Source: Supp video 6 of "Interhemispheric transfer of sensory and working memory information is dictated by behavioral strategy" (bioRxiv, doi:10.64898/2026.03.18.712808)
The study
The authors train head-fixed mice to compare sandpaper textures touched by the whiskers on the two sides of the face, and image calcium over the dorsal cortex of both hemispheres to study how information passes between them. Mice are classed as active or passive by how much and how early they move in a simultaneous version of the task.

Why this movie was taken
It shows an example session from mouse 4 (labelled active) in the DELAY task. The first texture touches the right whiskers for 2 s; after a delay, typically 2 s, the second touches the left whiskers for 2 s, then comes the response window. Trials shown are non-matching (P100 rough, P1200 smooth) with licking correctly withheld. GCaMP6f is imaged by wide-field through the intact skull at 20 Hz. Colour is ΔF/F, from -0.2% (dark blue) to 0.5% (white). Black lines outline the two hemispheres. Clock in seconds, -2.95 to 7.95; 0 is when the first texture stops. No scale bar.

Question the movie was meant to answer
Where and when does cortical activity change in each hemisphere during the trial?

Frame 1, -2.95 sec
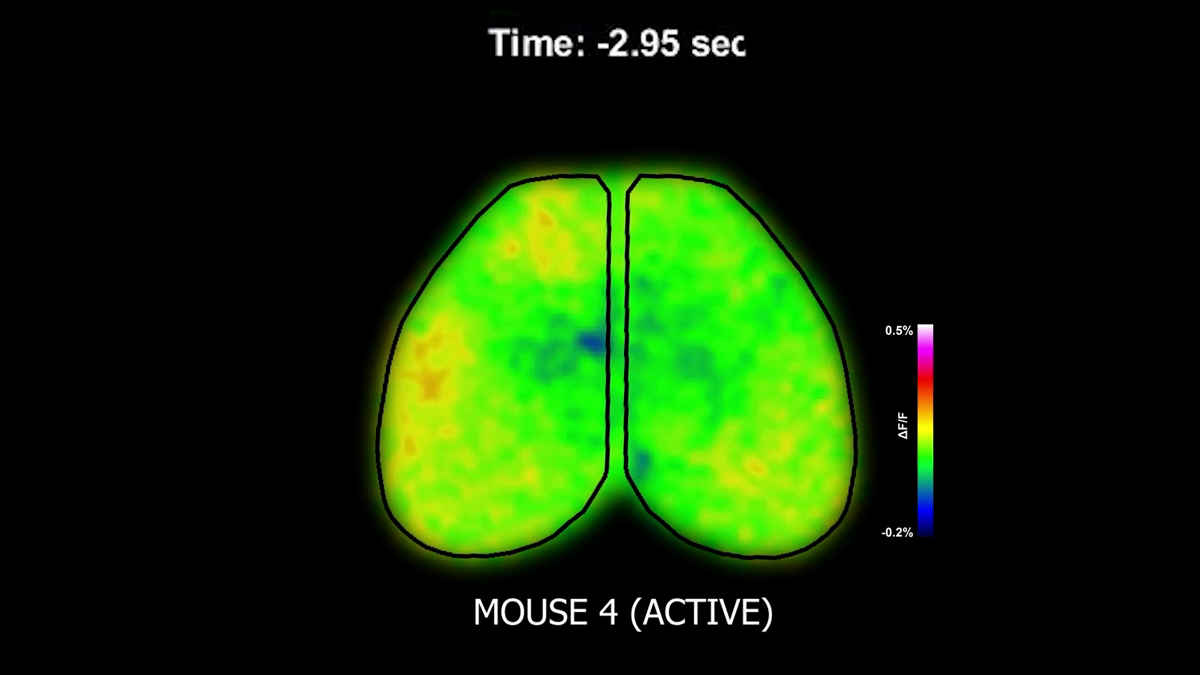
The dorsal cortex of both hemispheres is in its pre-touch state, about 3 s before the first texture stops at the right whiskers. GCaMP6f brightens when spiking and synaptic input raise calcium in the cells expressing it, so each point pools many cell bodies and much neuropil, and blood volume can also shift a signal this small. Whisker input crosses in the brainstem and reaches the opposite barrel cortex through the thalamus. The right whiskers should therefore drive left barrel cortex first, and the left whiskers should drive right barrel cortex after the delay. Barrel cortex also connects with secondary somatosensory and frontal motor areas, while callosal axons link the hemispheres. To compare textures, the mouse must carry information about the first across the delay and bring it together with the second.

Activity is now low and patchy, mostly near 0 to 0.15% ΔF/F. Lateral cortex on the left, probably including whisker somatosensory areas, and a left frontal patch are slightly raised, up to about 0.2%, while medial cortex is lower, with one spot near the midline below zero. This mild asymmetry precedes touch, so it could reflect anticipation, whisking or other movement, or ongoing fluctuation; one frame cannot separate these.

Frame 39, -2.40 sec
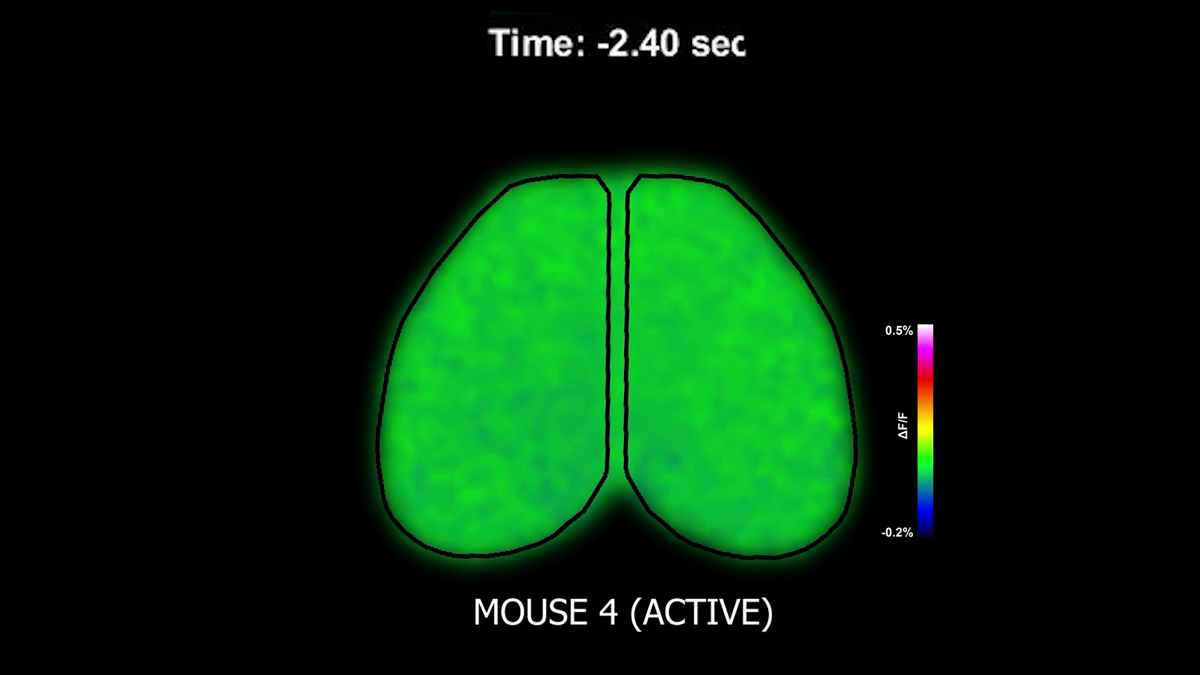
Cortex on both sides settles to a nearly uniform level close to 0% ΔF/F, with no whisker-evoked response yet. The raised left lateral and frontal areas lose about half their signal in 0.3 s and the rest by about -2.45 sec, which is compatible with GCaMP6f calcium falling after an earlier bout of activity, perhaps whisking or other movement. The rest of the cortex fades alongside them. The dip near the midline deepens slightly, then fills in by -2.50 sec. Rises and dips vanishing together probably mean these frames fall in or near the baseline used to calculate ΔF/F; related work from this task family divides each pixel by frames just before the start cue (PMC7142160). That forces the map toward zero, so the flatness does not show silent or matched hemispheres, and the earlier left-right difference describes departure from this reference.

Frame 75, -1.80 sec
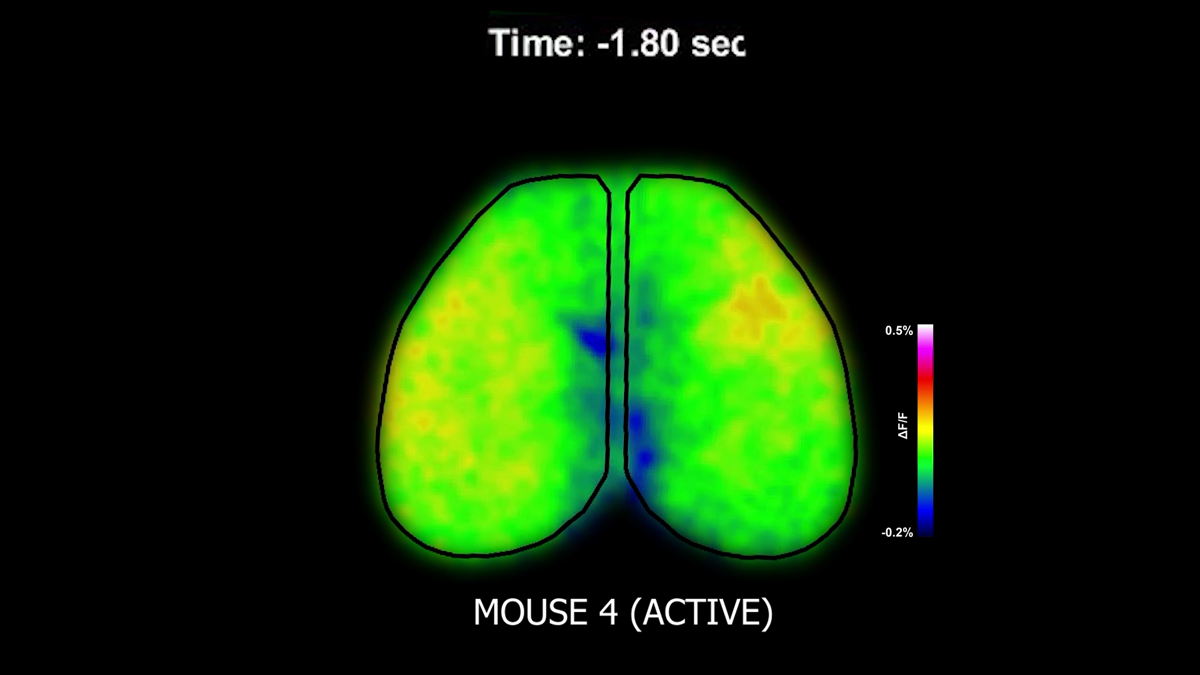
Both hemispheres are now activating before touch, in keeping with arousal, anticipation or movement rather than an answer to the texture. Calcium first slips slightly below the reference, mostly in posterior and medial cortex, by -2.30 sec. Anterolateral cortex then rises on both sides, and the steepest gain comes after about -1.95 sec. The left now shows a broad lateral rise from anterior to posterior cortex, while the right peaks more focally in anterolateral cortex, perhaps face or forelimb sensorimotor areas, at roughly 0.2%. In a related texture task a start tone sounds about 2 s before the texture stops, and barrel cortex begins to rise just after it (PMC7142160). A cue, whisking or body movement could recruit such widespread cortex here, but none is visible.

Midline cortex lags behind: a left wedge and a right posterior, probably retrosplenial, strip fall to about -0.1% by -2.00 sec, and only the strip has begun to recover. In that task retrosplenial cortex is suppressed between cue and touch (PMC7142160), so reduced activity is possible, but a sharp wedge beside the large midline veins suggests that blood absorbing light contributes.

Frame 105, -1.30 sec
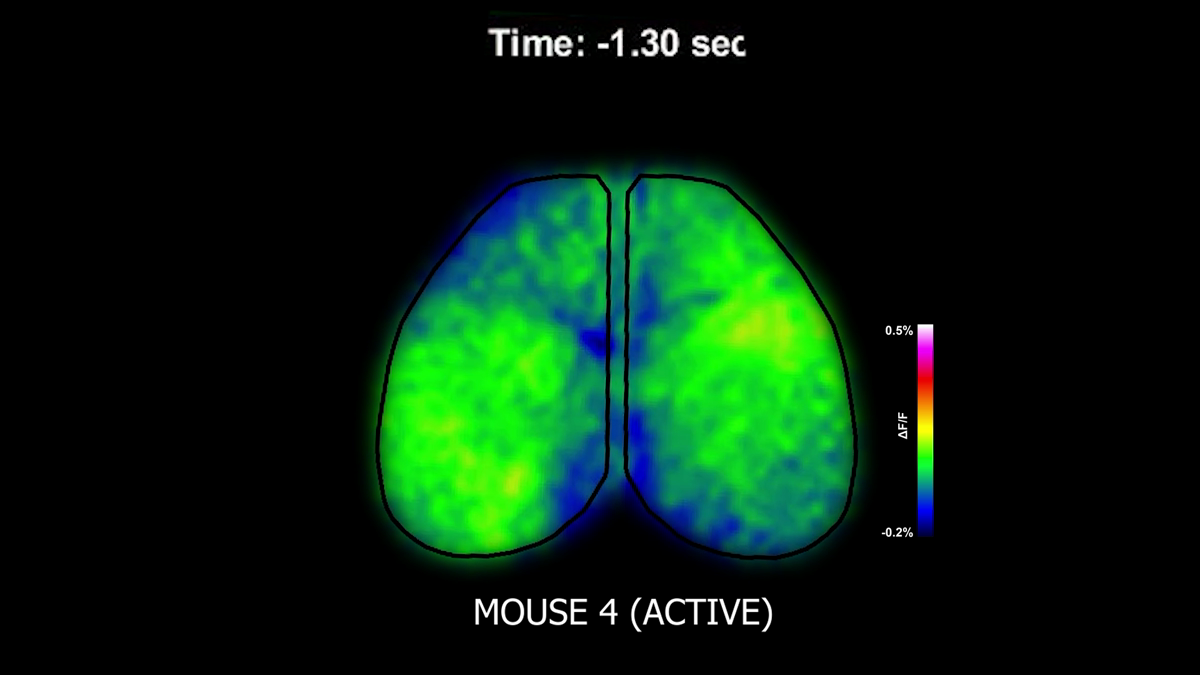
The pre-touch activation proves to be a brief, shared transient: cortex on both sides climbs until about -1.65 sec, then falls quickly, most steeply after -1.55 sec. The right anterolateral focus and left lateral to posterior cortex reach roughly 0.2 to 0.25% ΔF/F and are the last to fade, near 0.1 to 0.15% at -1.30 sec. A fall over about 0.3 s fits GCaMP6f calcium clearing once a short burst of input ends, perhaps one driven by a cue, whisking or a postural movement. The first texture has still not stopped at the whiskers.

Left anterolateral frontal cortex declines early and ends near -0.1%. Neurons there may be less active than at baseline, but blood volume rising after the burst would also absorb light and lower the signal.

Midline cortex takes part too: its dips become shallower at the peak and deepen again afterward, suggesting a local negative offset beneath the shared transient.

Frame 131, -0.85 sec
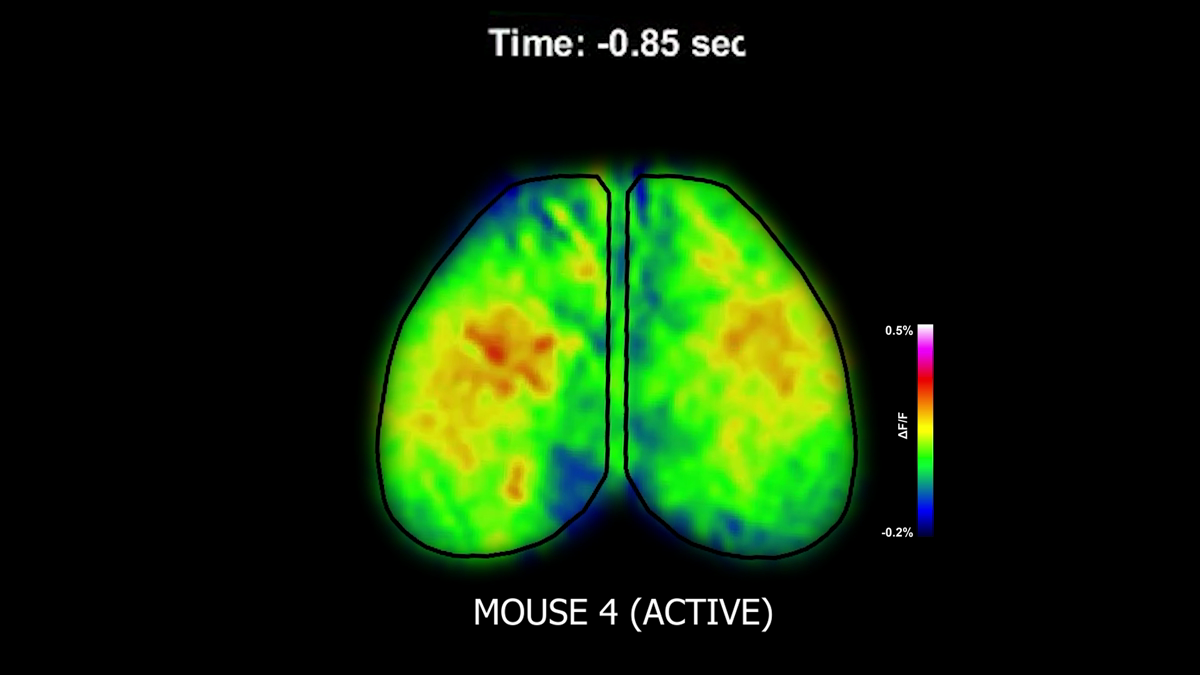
The cortex enters a second, stronger activation before the texture stops, and this time it starts on the left. After slipping to a minimum near -1.2 sec, a left mid-hemisphere patch, probably limb or trunk somatosensory cortex with neighbouring motor cortex, rises first and stands out by -0.95 sec. The right anterolateral focus follows weakly. Within the last 0.1 s both hemispheres climb steeply together, to roughly 0.25 to 0.3% ΔF/F in the left patch and 0.2% on the right.

A left lead would suit contact with the right whiskers, but it probably comes too early for that: in a related task the texture is still approaching at -1 to -0.5 s, mainly before first touch (PMC7142160). The patch also seems too medial and anterior to be barrel cortex, and the bilateral recruitment fits whisking or a body movement as this active mouse anticipates touch. Neither is visible here.

Left frontal cortex and the midline wedge recover as well, so the shared rise outweighs their negative offset. The left posterior medial strip stays lowest, suggesting retrosplenial cortex joins less, or that blood still masks it.

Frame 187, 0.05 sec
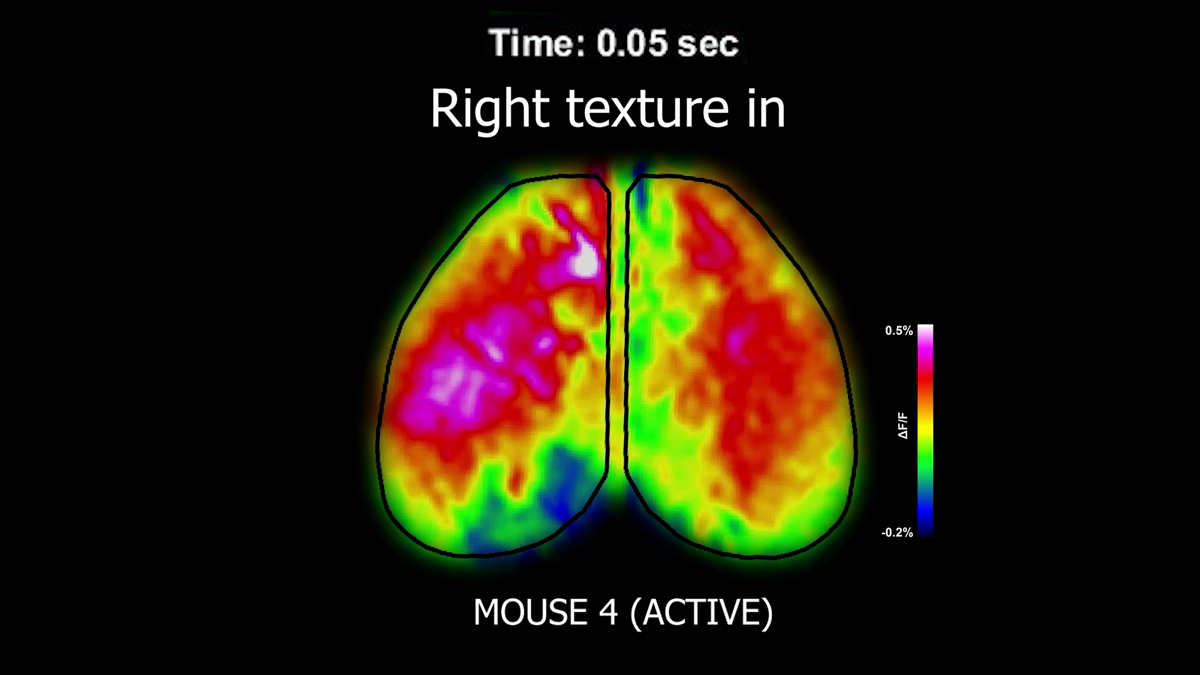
Left barrel cortex is now responding to the right whiskers, as the crossed pathway predicts. The shared rise climbs until about -0.55 sec, then levels off on both sides. A distinct patch behind and lateral to the early left focus emerges by -0.10 sec and reaches about 0.4 to 0.45% ΔF/F at 0.05 sec, when the movie marks the right texture as in. Because this begins before the stop, whiskers probably meet the approaching texture early; whisking may add to it. Its separation supports the early focus being mainly limb or trunk cortex.

Left medial frontal cortex, probably secondary or whisker motor cortex, strengthens from about -0.40 sec and reaches the scale's top. It leads the barrel patch, so anticipation or movement probably contributes alongside later sensory input. Right lateral cortex reaches only about 0.3%, through whisking, arousal or callosal input.

Left posterior cortex, probably visual and retrosplenial, instead falls toward or below baseline after -0.55 sec, from reduced activity or blood absorption.

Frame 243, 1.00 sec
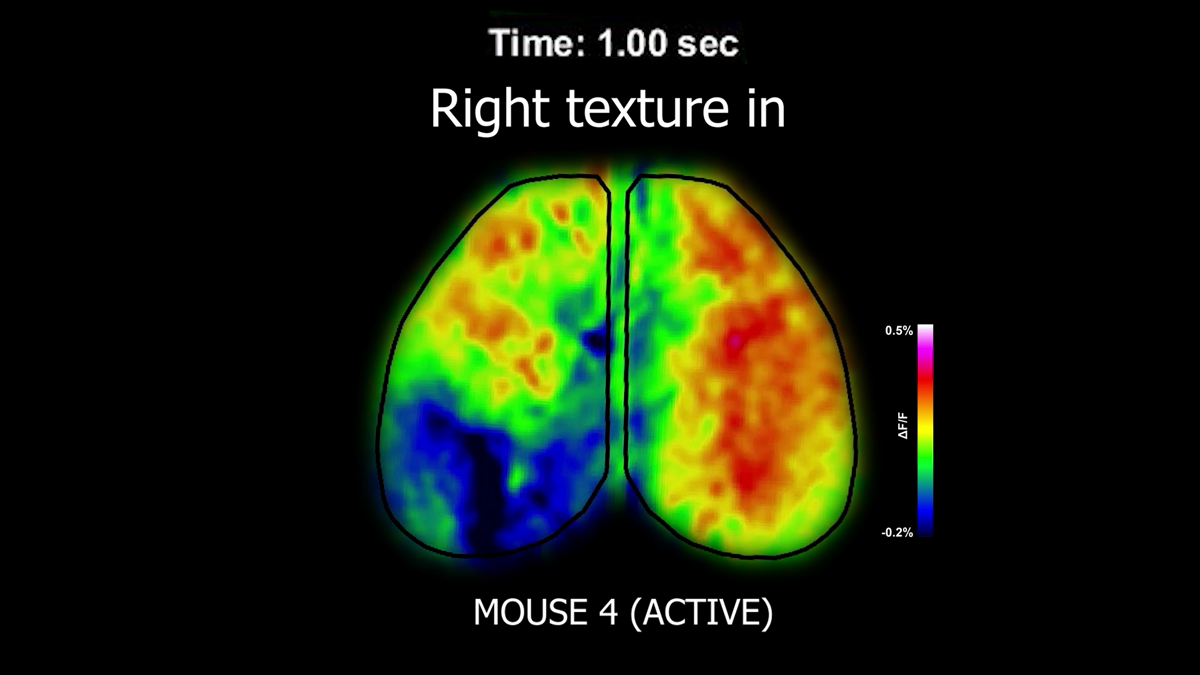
The response crosses from left to right barrel territory within the first touch, then dies on the touched whiskers' side and lasts on the other. The left barrel patch tops the scale at 0.15–0.20 sec and the more medial patch, probably limb or trunk cortex, by about 0.25 sec. Matching right lateral cortex follows by roughly 0.05–0.15 s, peaking near 0.40–0.45% ΔF/F at 0.30–0.40 sec. Callosal axons join the two barrel cortices (PMC8526058), so this order would suit transfer, but the right was already rising and shared whisking, movement or arousal could also drive it.

The left barrel patch then fades first and is close to baseline by 1.00 sec, with the texture still in, while the medial patch keeps about 0.2% and the right declines slowly to 0.25–0.3%. Barrel responses also weaken along touch sequences in behaving mice, partly through changed whisker movement (PMC11405846); recruited inhibition may add to it. Left medial frontal cortex dims from about 0.25 sec.

Left posterior cortex falls steeply after 0.35 sec, reaching the bottom of the scale by about 0.85 sec along a branching, vessel-like trough. Functional hyperaemia typically develops on this timescale, so absorbing blood probably exaggerates the left decline; suppressed neural activity may add to it.

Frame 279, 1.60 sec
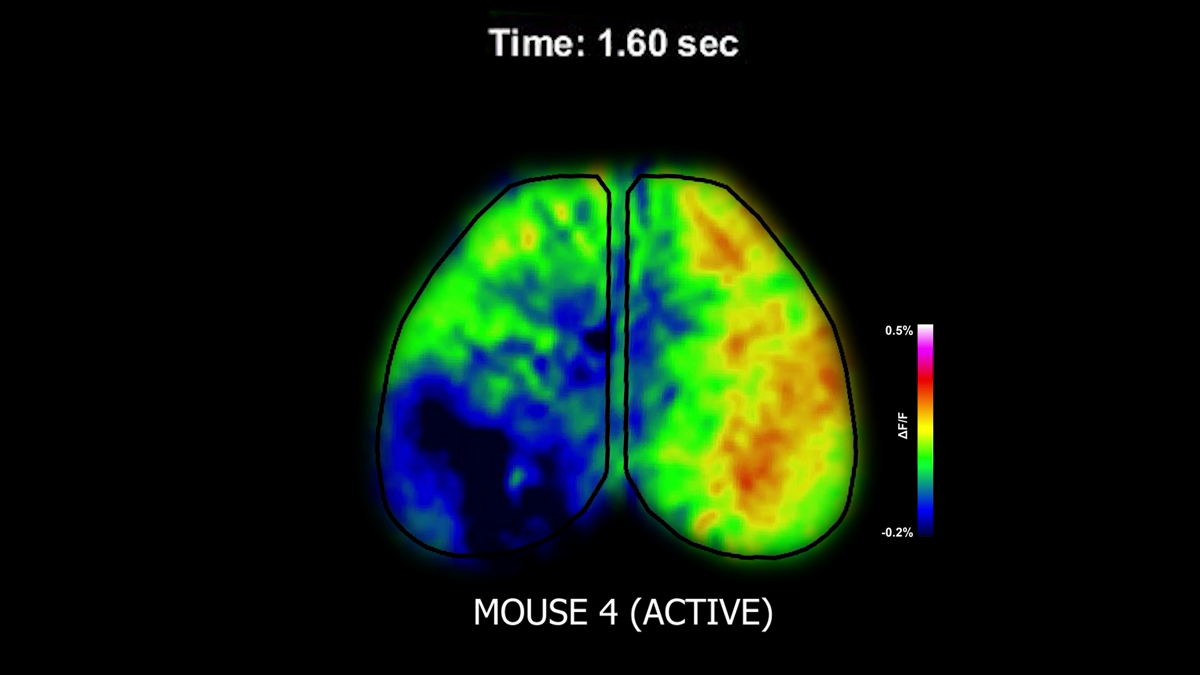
Cortex on both sides loses much of its remaining activation in parallel, most quickly between about 1.1 and 1.3 sec and slowing by 1.40 sec. The left limb or trunk patch drops from about 0.2% ΔF/F to near or just below baseline, and right lateral cortex from 0.25–0.3% to about 0.15–0.2%. A shared fall suggests that a common drive, such as whisking, movement or arousal, is waning. The right retains more signal, with a posterior lateral focus (perhaps posterior barrel, visual or parietal cortex) fading least. Callosal input or posture could sustain it, but neither is visible.

The left barrel patch sinks on past baseline to about -0.1%, as the trough behind it widens and reaches into it. Left posterior cortex already sits at the bottom of the scale, so any further fall there is hidden. Neural suppression and blood absorption remain inseparable, so the imbalance may overstate the right's advantage.

The texture label disappears between 1.50 and 1.60 sec, earlier than the nominal 2 s, and no release response accompanies it, so it need not mark withdrawal.

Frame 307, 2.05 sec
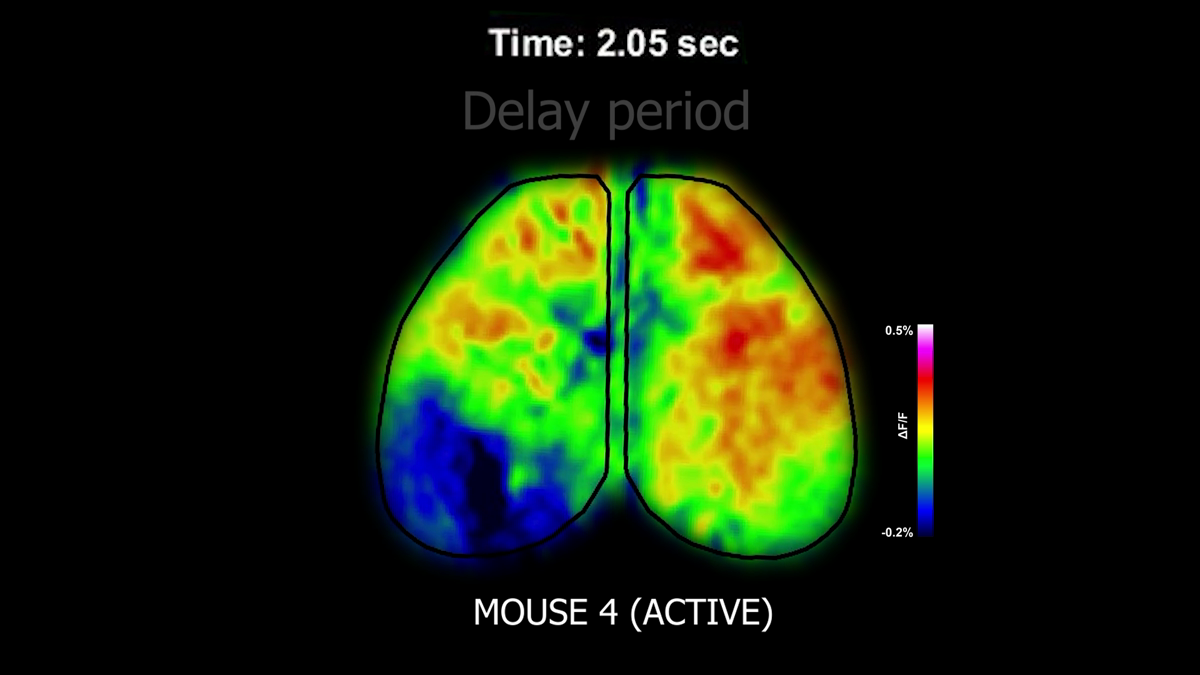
Cortex on both sides reactivates as the touch period gives way to the delay. The decline stalls until about 1.75 sec; calcium then climbs quickly by 1.85 sec and more slowly to 2.05 sec. Left frontal and anterolateral patches, probably motor and face or forelimb somatosensory cortex, rise from about 0.05–0.1% to 0.2–0.25% ΔF/F, while matching right areas reach about 0.3%.

The left barrel patch joins in, climbing from about -0.1% to just above baseline, although the trough behind it stays near the bottom of the scale. Its gain of about 0.15% resembles that of the left limb or trunk patch, so the rise is shared rather than confined to the cortex of the touched whiskers. Texture release may contribute, but whisking, a postural movement or arousal as the texture withdraws fits the spread better. The right posterior focus fades as anterior areas rise, so its persistence was not part of this drive. This onset burst alone cannot show memory of the texture.

The delay label appears around 2 sec, when the texture should actually leave.

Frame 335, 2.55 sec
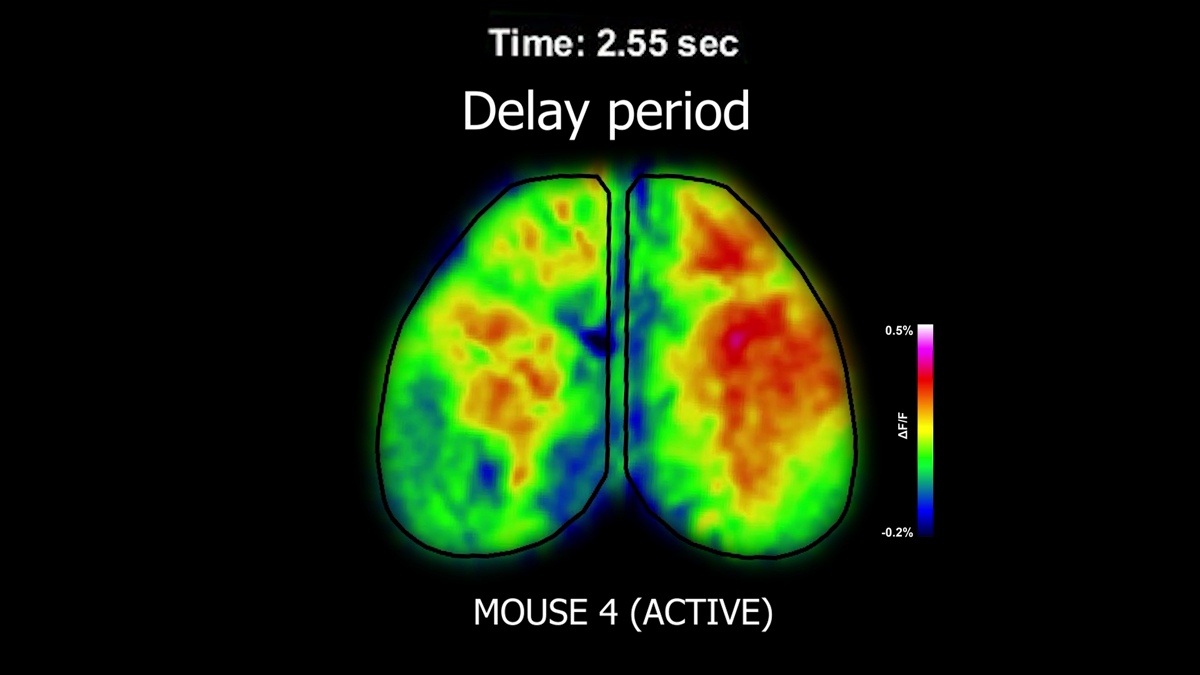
The delay-onset burst gives way to a brief, right-weighted plateau in sensorimotor cortex. Calcium rises on both sides until about 2.25 sec, after which the areas diverge. Left frontal cortex, probably motor, falls back to roughly 0.15–0.2% ΔF/F, while the left limb or trunk patch holds about 0.2–0.25% and the right anterolateral focus stays near 0.35%. Brief motor drive as the texture withdraws, followed by continuing posture, whisking or arousal, could explain this. Anticipation of left-whisker touch or a memory carried by these areas is also possible, but averaged calcium in one session cannot distinguish them.

Left barrel cortex rebounds more than its neighbours, from about 0.05% to 0.17% by 2.25 sec, then eases to about 0.1%. Release of the right whiskers, recovery from suppression or clearing blood could each favour it. Left posterior lateral cortex behind it recovers from near the scale's bottom to around 0%, and tissue nearer the midline keeps rising after anterior areas fall back, so a separate, slower process is likely: blood volume clearing, release from suppression, or both. Posterior medial strips, probably retrosplenial, instead sink on both sides toward -0.1%, so recovery is not a uniform posterior rebound.

